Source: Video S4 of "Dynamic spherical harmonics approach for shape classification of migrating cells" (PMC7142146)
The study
The authors test whether 3D shape descriptors followed over time help classify migrating cells, using simulated cells and T cells filmed in three mouse organs.

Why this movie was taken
It is an example of the intravital two-photon data. GFP+ or dsRed+ donor T cells were transferred into recipient mice, which were then infected with a virus to generate memory T cells. Red presumably shows dsRed+ T cells; surrounding tissue is not visible. Single panel, deconvolved 3D volume at 45 degrees perspective. The volume signal is shown first; computed Surfaces objects then fade in, opaque by halfway, and later become partly transparent. These are display changes, as is the final reset to time zero. Playback 15 fps. Stated intervals are 60 s for skin, 20 s for the other organs; the small clock appears to run 0:00:00 to 0:01:30, which does not fit these, so real duration is unsure. Scale bar 30 µm.

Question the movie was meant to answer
What shapes do the T cells have, and how do shape and position change over time?

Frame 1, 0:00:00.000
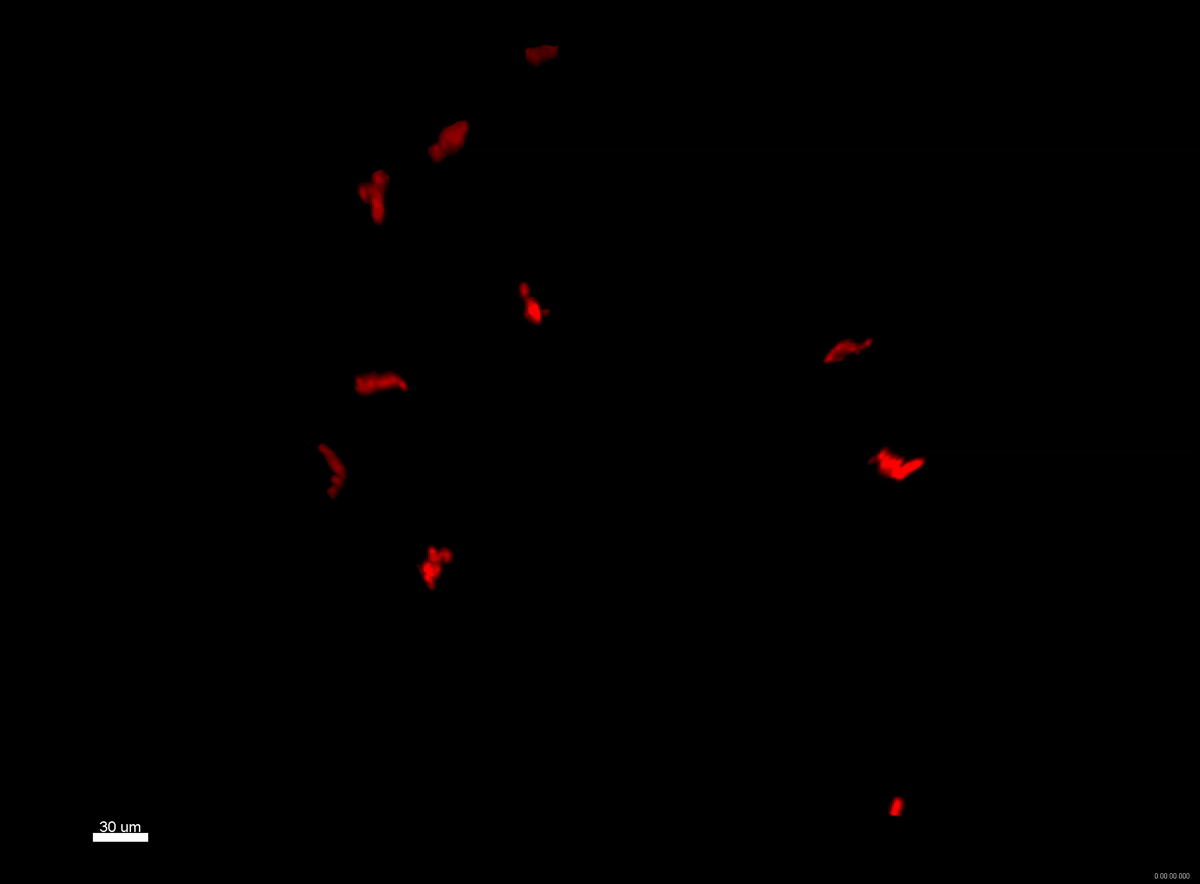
Memory CD8+ T cells are patrolling a peripheral organ, most likely the submandibular salivary gland, since the study's other two intravital movies fit lymph node (dense, small cells) and skin (slow, dendritic cells). Their dsRed marks only the transferred donor cells; the acini, ducts, connective tissue and macrophages they push between are present but unlabelled. In this gland, resident memory cells are known to form several protrusions at once, insert one into a permissive gap and move the body through, largely without needing integrins or chemokine signals (PMC7917134). This lets them touch many host cells and detect returning virus. The experiment asks how these shapes and positions change together, and whether 3D shape over time can distinguish modes of migration.

At the start, about ten T cells lie well apart, with no large clusters, consistent with a sparse sentinel population. Most are far from the sphere of a resting lymphocyte: several stretch to roughly 25–30 µm, some bent, and others carry two or three lobes or short arms. One cell has a round knob joined to its body by a narrow neck, and the brightest has a V-shaped, branched form that could also be two touching cells. Only the isolated cell nearest the viewer is short and compact. Such branching suggests cells probing or wedged into tight spaces, but one time point cannot show which end leads or whether any cell is moving.

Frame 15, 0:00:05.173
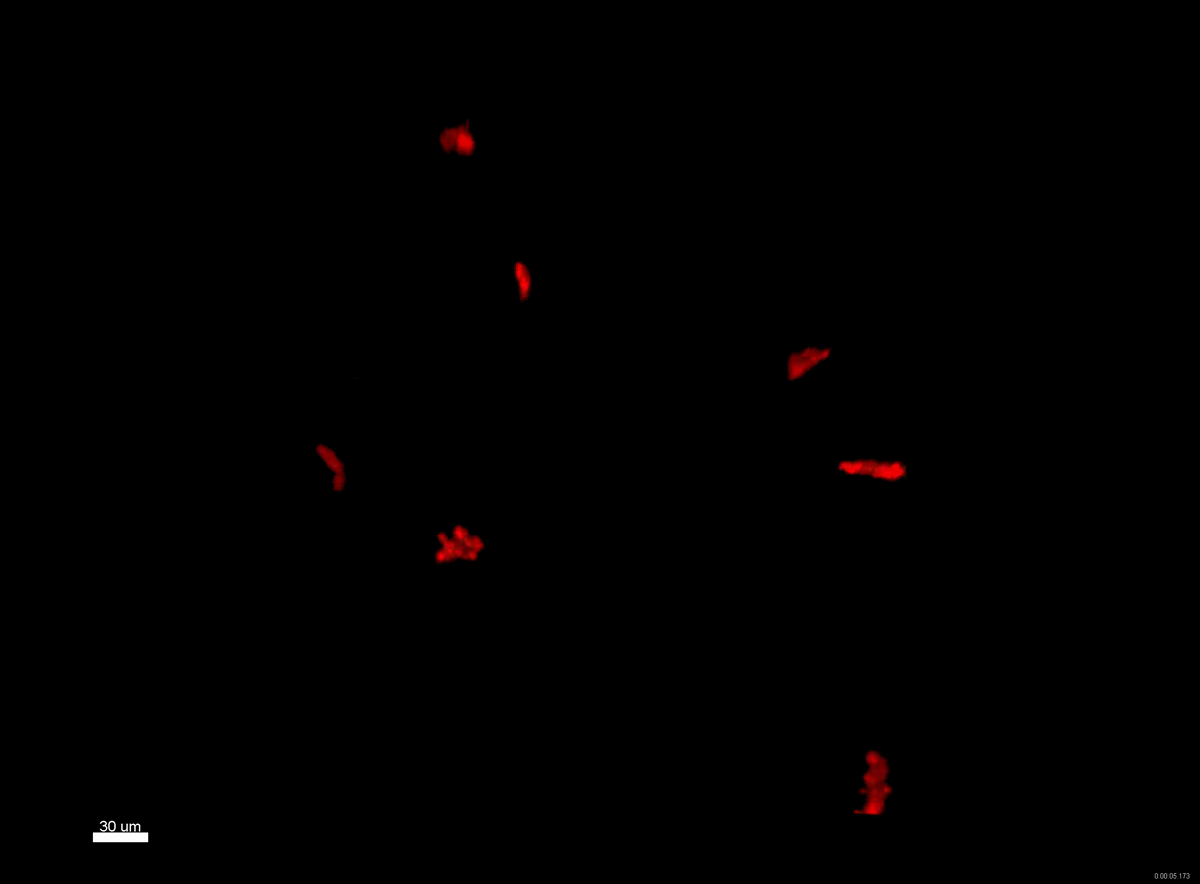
The T cells are crawling by sending protrusions ahead and pulling the body through behind, so shape and position change together. The knobbed cell shows this best: its body shrinks as the knob lengthens and fills, then the trailing lobe disappears, leaving a compact cell about 15 µm on in projection. Probably, actin pushed the knob through a narrow gap and myosin contraction squeezed the contents after it. The multilobed cell likewise draws in a bright rear lobe and spreads several blunt arms at its new site, while the arc-shaped cell bends and shortens almost in place. A tapered cell beyond the brightest one travels about 24 µm.

The V-shaped cell straightens into a single rod of about 35 µm, which favours one cell over two.

Three cells vanish without fragmenting, two shrinking progressively, so they probably left the imaged volume. Conversely, the "compact" nearest cell now emerges as a long lobed cell with a flat-cut end, so it was probably only partly inside the volume earlier. Each clock second is one image; if the 20 s interval stated for salivary gland applies, the knobbed cell moved at about 9 µm/min.

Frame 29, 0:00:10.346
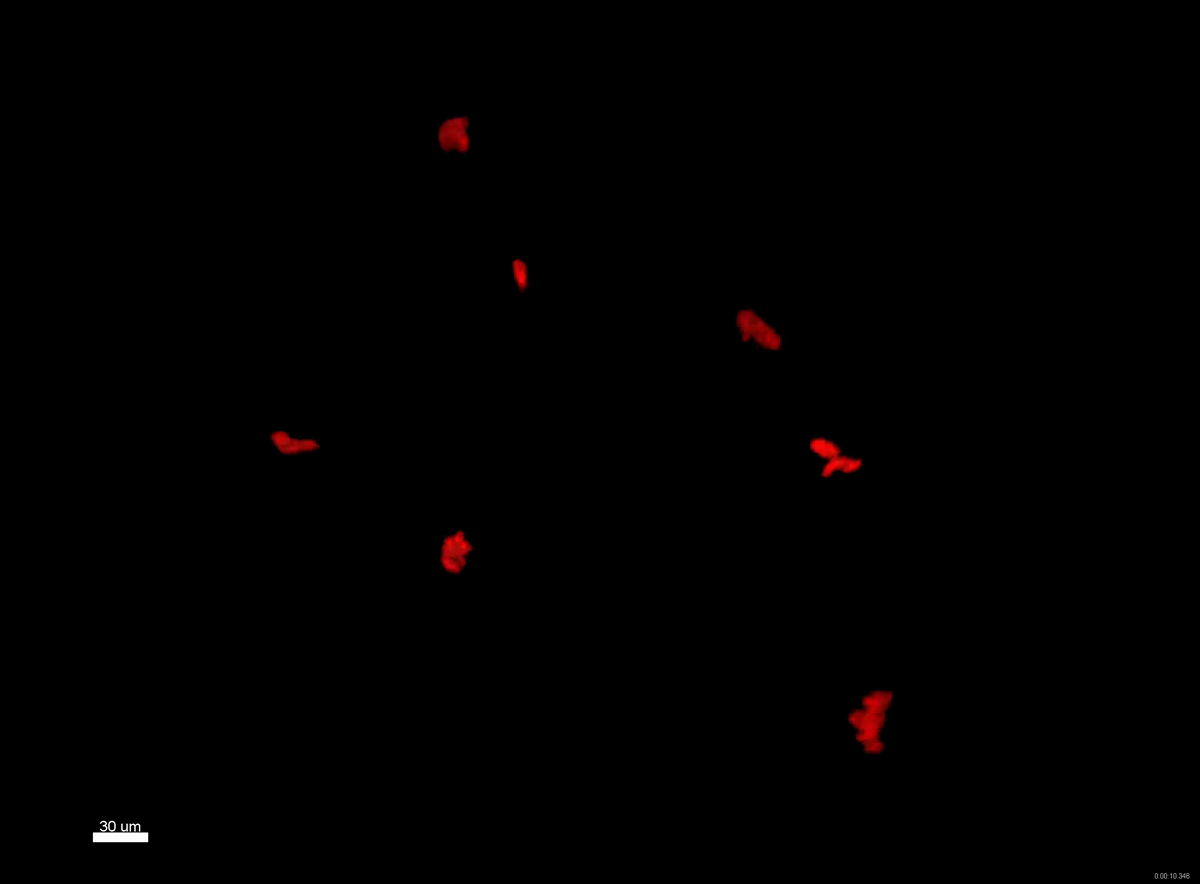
The T cells choose paths by competing protrusions. The rod-shaped cell splits its front into two arms while its rear draws in; the arm farther from the viewer then swells into a bright lobe on a thin neck as the other thins. Cytoplasm is probably flowing into the favoured arm, perhaps around an unlabelled obstacle. This continuous forking further supports one cell, although two touching cells are not excluded.

The tapered cell beyond it turns by pushing out a broad new lobe at an angle to its old body, which lingers as a narrow crossbar before being pulled in. The arc-shaped cell stretches along its path, then gathers into a thick front with a thin tail. The nearest cell moves fully into the volume and loses its flat end, confirming that the edge had cut it.

These four shift roughly 20–35 µm in projection. The multilobed cell remodels its arms almost in place, and the formerly knobbed cell and the farthest cell barely move, so shape change alone does not mean travel.

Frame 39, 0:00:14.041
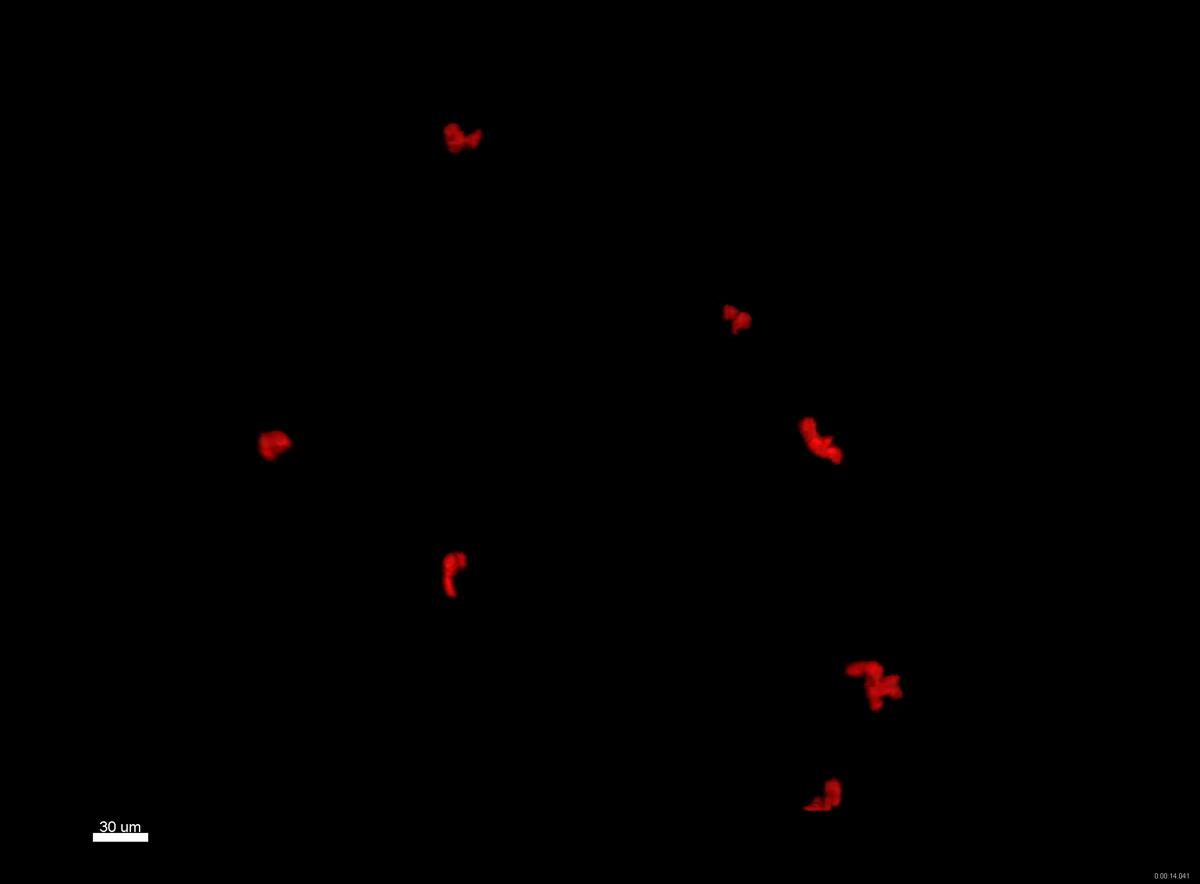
The T cells commit to one protrusion and then pull the body after it. In the forked cell the side branch disappears, the favoured arm extends a narrow tip that thickens, and the rear is drawn in, leaving one bent rod about 30 µm long. This settles the earlier competition and supports a single cell. The arc-shaped cell draws its thin tail into its thick front and rounds up, probably by myosin-driven rear contraction, about 35 µm from where it started.

The multilobed cell now polarises: it first loses its arms, then extends a slender process toward the viewer and shifts about 10 µm, ending hooked. The nearest cell advances, then sprouts several broad arms, as if probing again. The farthest cell mainly grows a side arm in place.

The turning, formerly tapered cell becomes two small lobes joined by a narrow waist; its shrinking visible area suggests squeezing or partial exit from the volume. The formerly knobbed cell dwindles and disappears, so its earlier stillness may have hidden movement in depth. A new flat-edged cell enters beside the nearest one.

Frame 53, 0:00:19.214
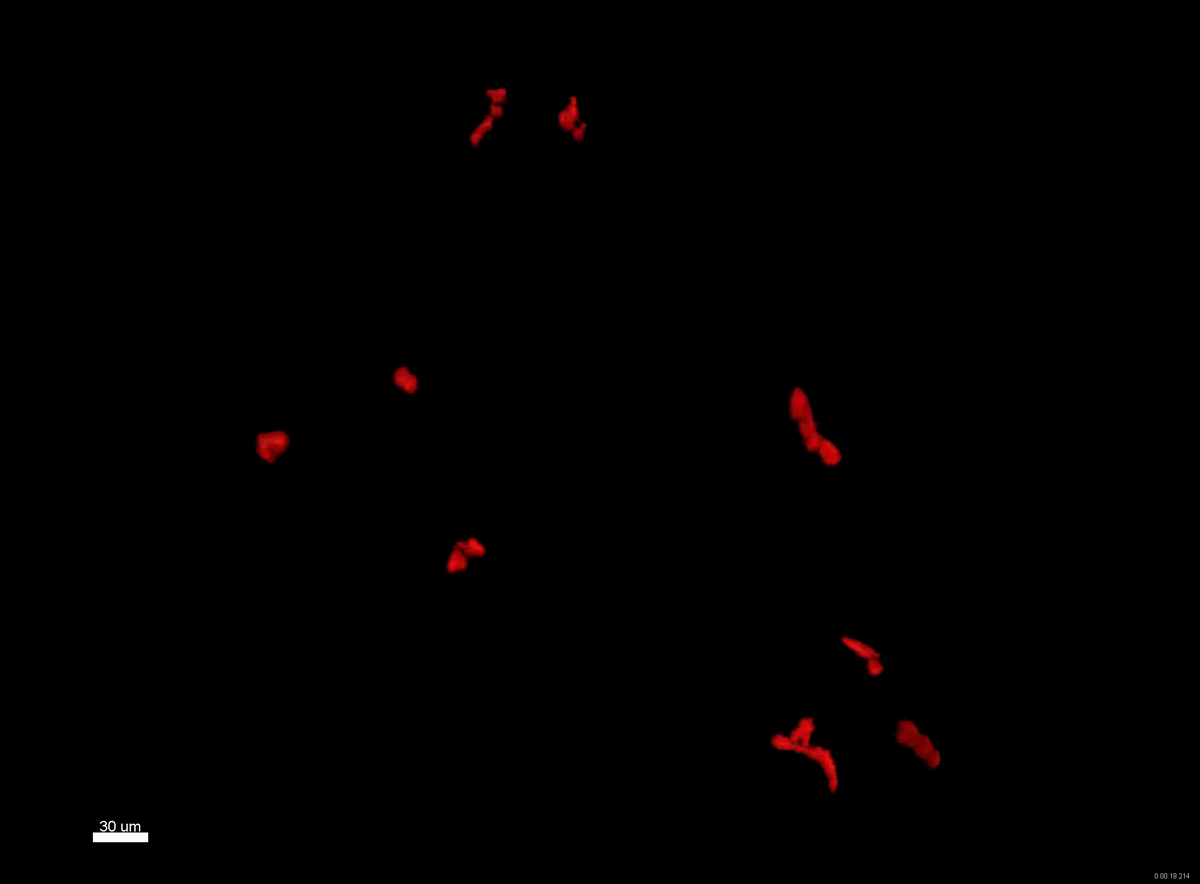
The T cells keep alternating between probing with several arms and committing to one axis. The nearest cell withdraws its broad arms one after another and becomes a slender spindle with a small knob at one end, about 15 µm away; its visible area shrinks, so it may be squeezing through a gap or partly leaving the volume. The formerly forked cell advances its far end while its near end stays put, stretching to nearly 50 µm with a waist. Protrusion is outrunning rear retraction, probably because the rear is caught in a tight space; adhesion could also hold it, though salivary-gland memory cells depend little on integrins (PMC7917134).

The multilobed cell pulls back the process it sent toward the viewer and swells its hooked end into a second lobe, so that process was not a committed front. The flat-edged cell enters fully as a branched form; its seemingly separate pieces join, suggesting thin bridges, though two cells are possible. The farthest cell thins into a beaded strand, while the rounded cell, formerly arc-shaped, stays still.

The turning cell, last seen as two small waisted lobes, disappears, supporting exit. Three others grow from slivers, so patrolling cells are exchanging with unseen depths.

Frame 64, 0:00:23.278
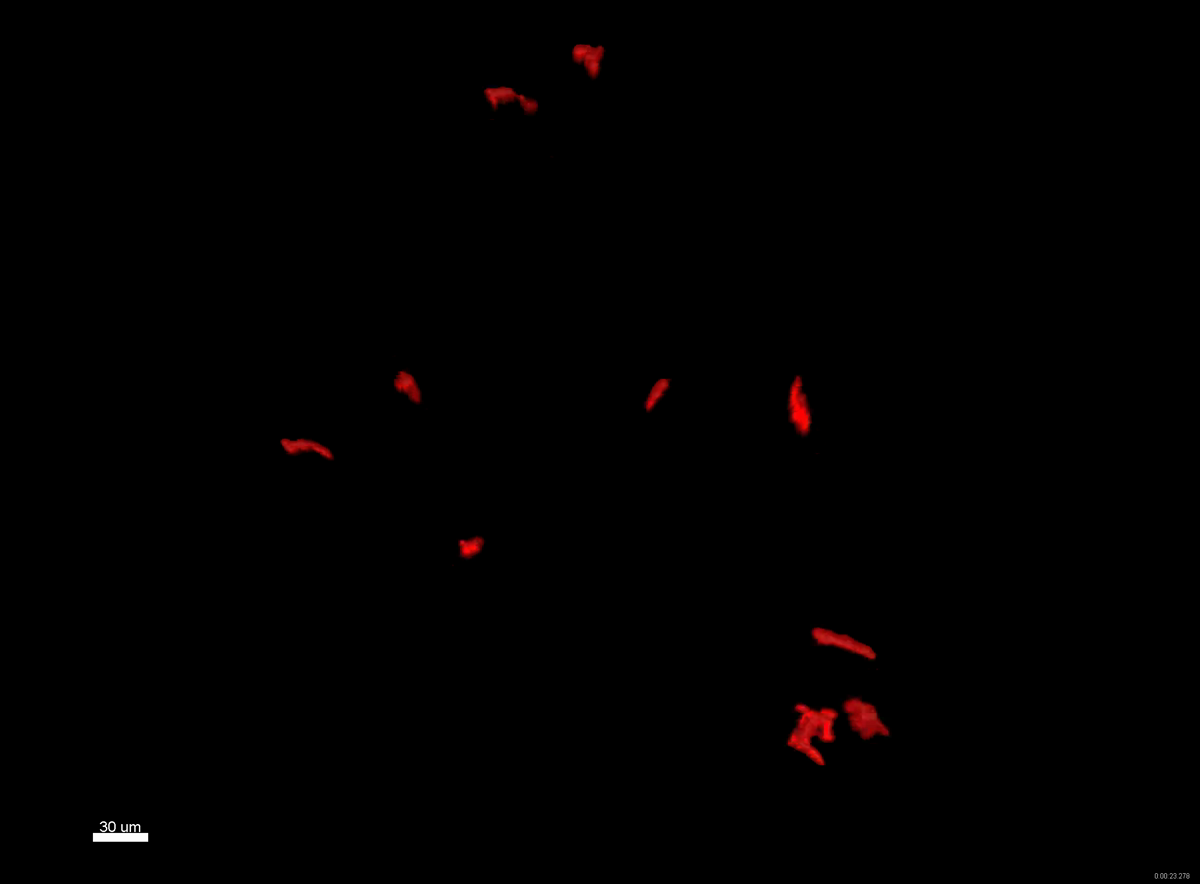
The T cells now let go at the rear, completing moves they began earlier. The cell stretched to nearly 50 µm withdraws its near end by over 15 µm while its far end advances only slightly, shortening to about 30 µm. This supports a temporarily held rear, probably freed by myosin contraction. The spindle cell advances its thin end about 15 µm, then absorbs its knob, so the knob was the rear.

The rounded cell reverses. It extends a thin process back the way it came and pours its body after it, moving about 20 µm along its old path; at each position its outline overlaps the one it had on the way out by about 70–90%. The same passage probably moulds it in both directions.

The lobed cell beside the branched one travels roughly 30 µm toward it with a broad front and tapering tail; contact is not established. The branched cell instead swaps arms almost in place, and another cell stretches and shortens again with little progress. The two-lobed cell contracts to one small lobe.

The farthest strand turns by trading its near process for a sideways one. Its neighbour dwindles and disappears, while two new cells enter, continuing the exchange with unseen tissue.

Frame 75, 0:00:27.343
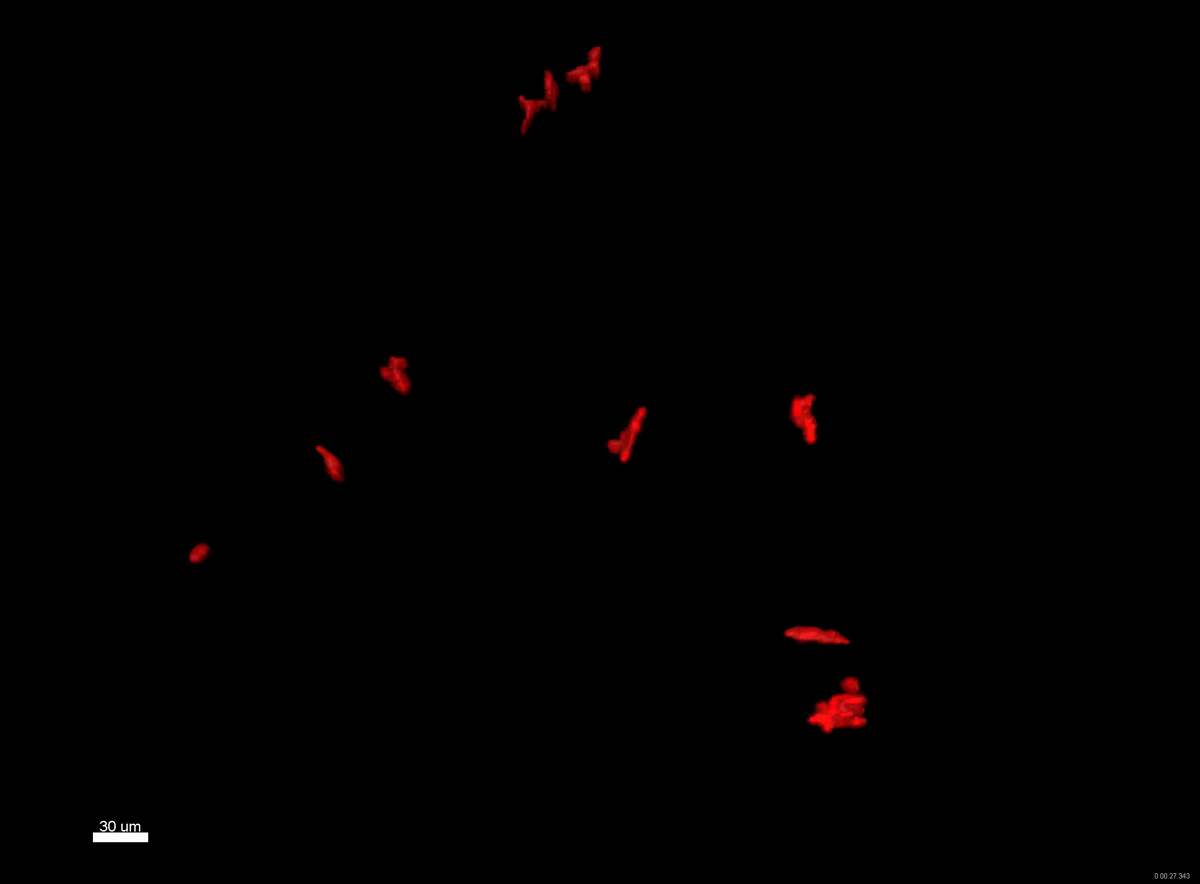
Two neighbouring T cells now converge, showing how patrolling can bring them together. The branched cell reaches toward its lobed neighbour and gathers in its outlying arms, while the neighbour narrows into a process with a terminal knob that then shortens. They end as one compact mass about 30 µm across. Their borders cannot be separated, so real contact is likely but one could lie behind the other; nothing shows signalling.

The rod-shaped cell beside them glides about 15 µm at nearly constant length, so protrusion and rear retraction are well coupled. The short central rod instead advances its near end about 30 µm and its rear about 20 µm, stretching and budding a side lobe near its front, probably a new rival protrusion. The brightest cell thickens almost in place. The former arc-shaped cell finishes retracing its path, bending as it goes, and is back within a few micrometres of where it began.

The farthest strand bends, then appears as a forked piece and a slender one: perhaps one cell with a thin bridge, or a new arrival. The small single lobe dwindles and disappears, supporting exit, and another small cell enters elsewhere.

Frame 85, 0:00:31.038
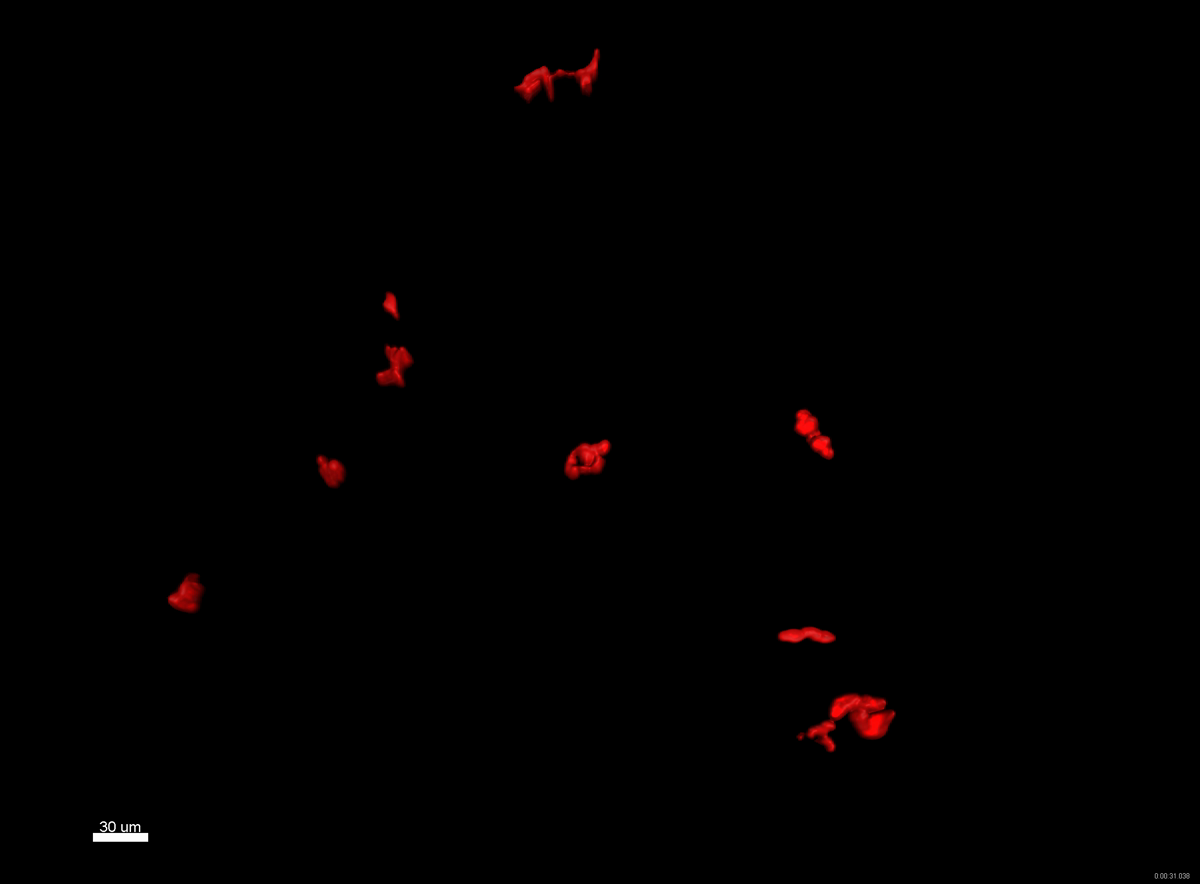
The T cells keep resolving rival protrusions. In the central rod, the side lobe wins: it swells as the old rod shortens and is absorbed, shifting the cell sideways, probably as cytoplasm flows into the new front. The cell ends ring-like with a short arm, perhaps wrapped around an unlabelled obstacle, though the computed surfaces now fading in may exaggerate the hole.

The two converged cells pack tightly, then spread into an arch, a thick lobe and a thin branched piece. Their association is loosening, but the pieces cannot be assigned to either cell.

The brightest cell pushes its near end out before withdrawing its far tip, moving about 10 µm and forming a waist, as if passing a tight gap. The nearby gliding rod slows, bends and shortens. The small recent entrant stretches, then gathers into a broad body roughly 25 µm on, while its tailed neighbour rounds up in place.

The farthest forked and slender pieces join, favouring one cell; a thin bridge then links it to the next, so contact is possible. Another small cell enters.

